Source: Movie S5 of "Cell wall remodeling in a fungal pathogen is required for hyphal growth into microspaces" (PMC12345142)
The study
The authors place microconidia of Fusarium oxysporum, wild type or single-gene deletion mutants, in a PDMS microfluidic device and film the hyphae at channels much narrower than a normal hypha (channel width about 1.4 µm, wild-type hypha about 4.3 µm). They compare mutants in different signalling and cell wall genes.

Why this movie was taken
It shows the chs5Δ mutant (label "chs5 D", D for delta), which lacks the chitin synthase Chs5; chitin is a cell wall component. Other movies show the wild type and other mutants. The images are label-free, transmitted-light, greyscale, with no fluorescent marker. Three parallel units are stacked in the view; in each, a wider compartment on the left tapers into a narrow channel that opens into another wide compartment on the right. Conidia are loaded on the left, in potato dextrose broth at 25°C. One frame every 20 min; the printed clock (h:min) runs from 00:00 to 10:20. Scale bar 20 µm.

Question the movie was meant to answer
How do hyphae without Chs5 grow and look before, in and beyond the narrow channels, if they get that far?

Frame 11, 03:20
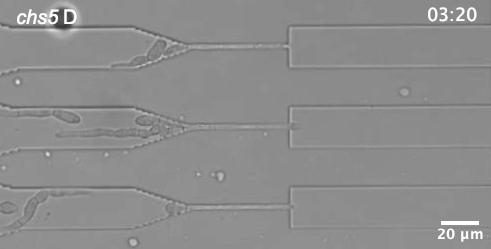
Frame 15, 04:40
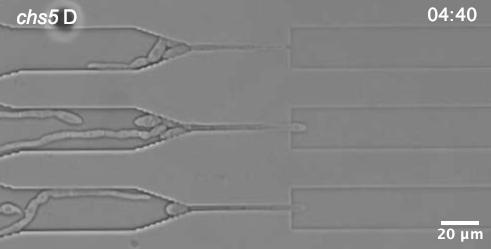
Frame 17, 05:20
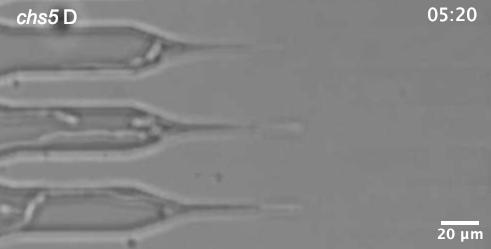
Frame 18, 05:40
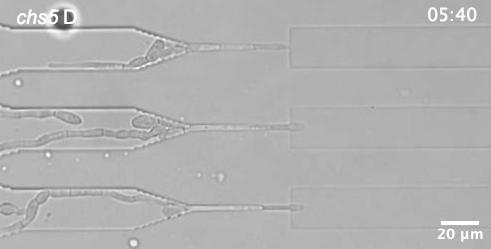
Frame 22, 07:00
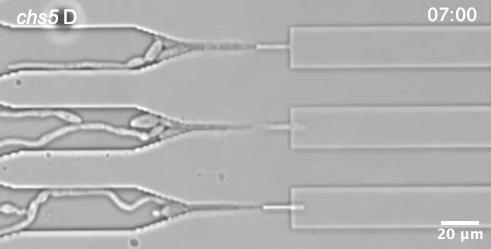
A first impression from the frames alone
Fluid beyond the channels changes refractive index in all three units together, passes a match with PDMS and reverses. Seen: the far outlines resemble the loading side early on, fade strongly between about 03:40 and 05:00, vanish at 05:20, and return from 05:40 with contrast reversed relative to the loading side in the same frame. A focus change cannot reverse one side only. The three units change almost in step although their hyphae reached the exits at different times and the upper tip never visibly emerged. Inference: the far sides probably share one reservoir that became concentrated once hyphae restricted inflow, or that dried independently of the fungus. Slow water loss through PDMS is established. Either way, hyphae may have created or met a steep osmotic difference across a plug about 1.4 µm wide.

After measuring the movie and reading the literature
Exit-side fluid drifts and can reverse contrast
In this fungal microchannel device the optical contrast of the exit-side liquid fades over hours in 5 of 8 recordings until the walls vanish, and in 2 of 8 it clearly inverts, most simply because the liquid becomes concentrated, a drift the paper does not mention.

Limits first: no cell-free device, osmolarity reading or holographic movie was available to me, so the cause is inferred and any effect on the fungus is untested.

What is seen is firm. With near walls as the reference in each frame, far-wall gain falls from about 1 to 0.1 at 05:00, crosses zero at 05:20 and stays at roughly -0.25 to -0.45, in 3 of 3 lanes. A frame with the same defocus earlier shows the far walls fully. The far fluid thus passed the refractive index of PDMS while the loading side did not.

It is not peculiar to this mutant. Five of eight recordings reach a match and two clearly reverse (chs5D, gas1D); WT fades only partly, and hog1D and ck1D never get there. Contrast is abruptly restored four times, three in mpk1D and once in WT. One mpk1D lane without any channel fades and recovers with its neighbours in both cycles, and another mpk1D recording is nearly matched at 00:20 with largely empty channels. Plugging by hyphae is therefore not a necessary trigger, though plugging of a whole arm could help. In one gas1D lane contrast grades along the open channel, as a solute gradient would.

The simplest cause is concentration of a small outlet volume: outlet liquid was removed with tissue. A match needs very strong concentration on textbook indices, so another fluid is unlikely but not excluded.

For the biology I claim little. Both chs5D tips that emerged stall near the exit while one measured loading-side tip keeps growing. But unit 2 stalls well before the match, gas1D tips advance in the channel after reversal, and a tsc2D branch forms near the match. Concentration alone does not set arrest.

The practical point is for Fig. 3A: mpk1D far compartments are brighter than PDMS, the wt ones darker at first and later near a match, so the high refractive index of mpk1D tips was shown under unequal external conditions. The flat wt signal despite its own drift argues against a purely optical or osmotic account. Fig. S1E shows inverted shading in 3 of 3 mpk1D lanes. The passages and figures I read do not mention it.

Medium concentration in PDMS devices is known in kind (abstract openings); the nearest opened paper uses the same device without noting it (PMC8092280). I class this as a real optical change and a device artefact. It does not overturn the pooled pass rates. Decisive test: cell-free devices and wet outlets, WT and mutant in parallel.

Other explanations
1. Focus or display scaling: about 0.02. Same-frame reference walls; frames 8 vs 17.
2. Hyphal plugging as necessary trigger: about 0.1. For: in chs5D and gas1D the fade follows hyphae entering channels (2 recordings). Against: 1 of 1 channel-less lane fades in step; 1 recording is matched at the start with 3 largely empty channels; WT recovers with hyphae in its channels. The channel-less lane shares the far space with other lanes, so it excludes plugging of that lane, not of the whole arm. As a contributor: about 0.4.
3. Roof collapse or air: about 0.04. Collapse weakens but does not reverse contrast; air would strengthen the original sign.
4. Fungal secretion or lysate: about 0.04. Lanes without hyphae change equally; restored within 1-2 frames.
5. Another fluid (oil, silicone): about 0.08. Smooth change and restoration argue against it, but composition is unmeasured, and the large concentration needed keeps it open.

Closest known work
Nearest opened paper: PMC8092280 (passages only): same cross-shaped device, inflow 0.8 ul per hour, four outlets; added 0.6 M KCl raised N. crassa passage from 33% to 75%. The passages found describe no drying or contrast drift. Left as new: only that the exit medium in this assay can drift through a match with PDMS without being noticed.
PMC12345142 (source, opened): same images, effect visible but unmentioned.
Abstract openings only, not opened: PMC6011063 (PDMS plates raise embryo medium above 600 mOsm/kg; same kind, slower, measured by osmolality); PMC8158514 (high water evaporation as a PDMS limitation); PMC4372687 (outlet evaporation used as a pump); PMC7915968 (index mismatch of chip and medium creates measurement artefacts). No paper on outlet drying in hyphal devices turned up; the keyword searches are a limited test.

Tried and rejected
Focus as cause: rejected (frames 8 vs 17). Gradient along the far compartment: none beyond scatter. Plugging as necessary cause: not supported by the channel-less lane and early mpk1D frames, but whole-arm plugging as a contributor not excluded. A single contrast threshold for growth arrest: contradicted by tsc2D, gas1D and the early chs5D stall. Absolute index from contrast: dropped. Late gains in crowded recordings (hog1D, WT after about 14 h, first mpk1D after about 18 h) are biased by hyphae on the walls and not used. Systematic tip speeds before and after refills were not tracked.

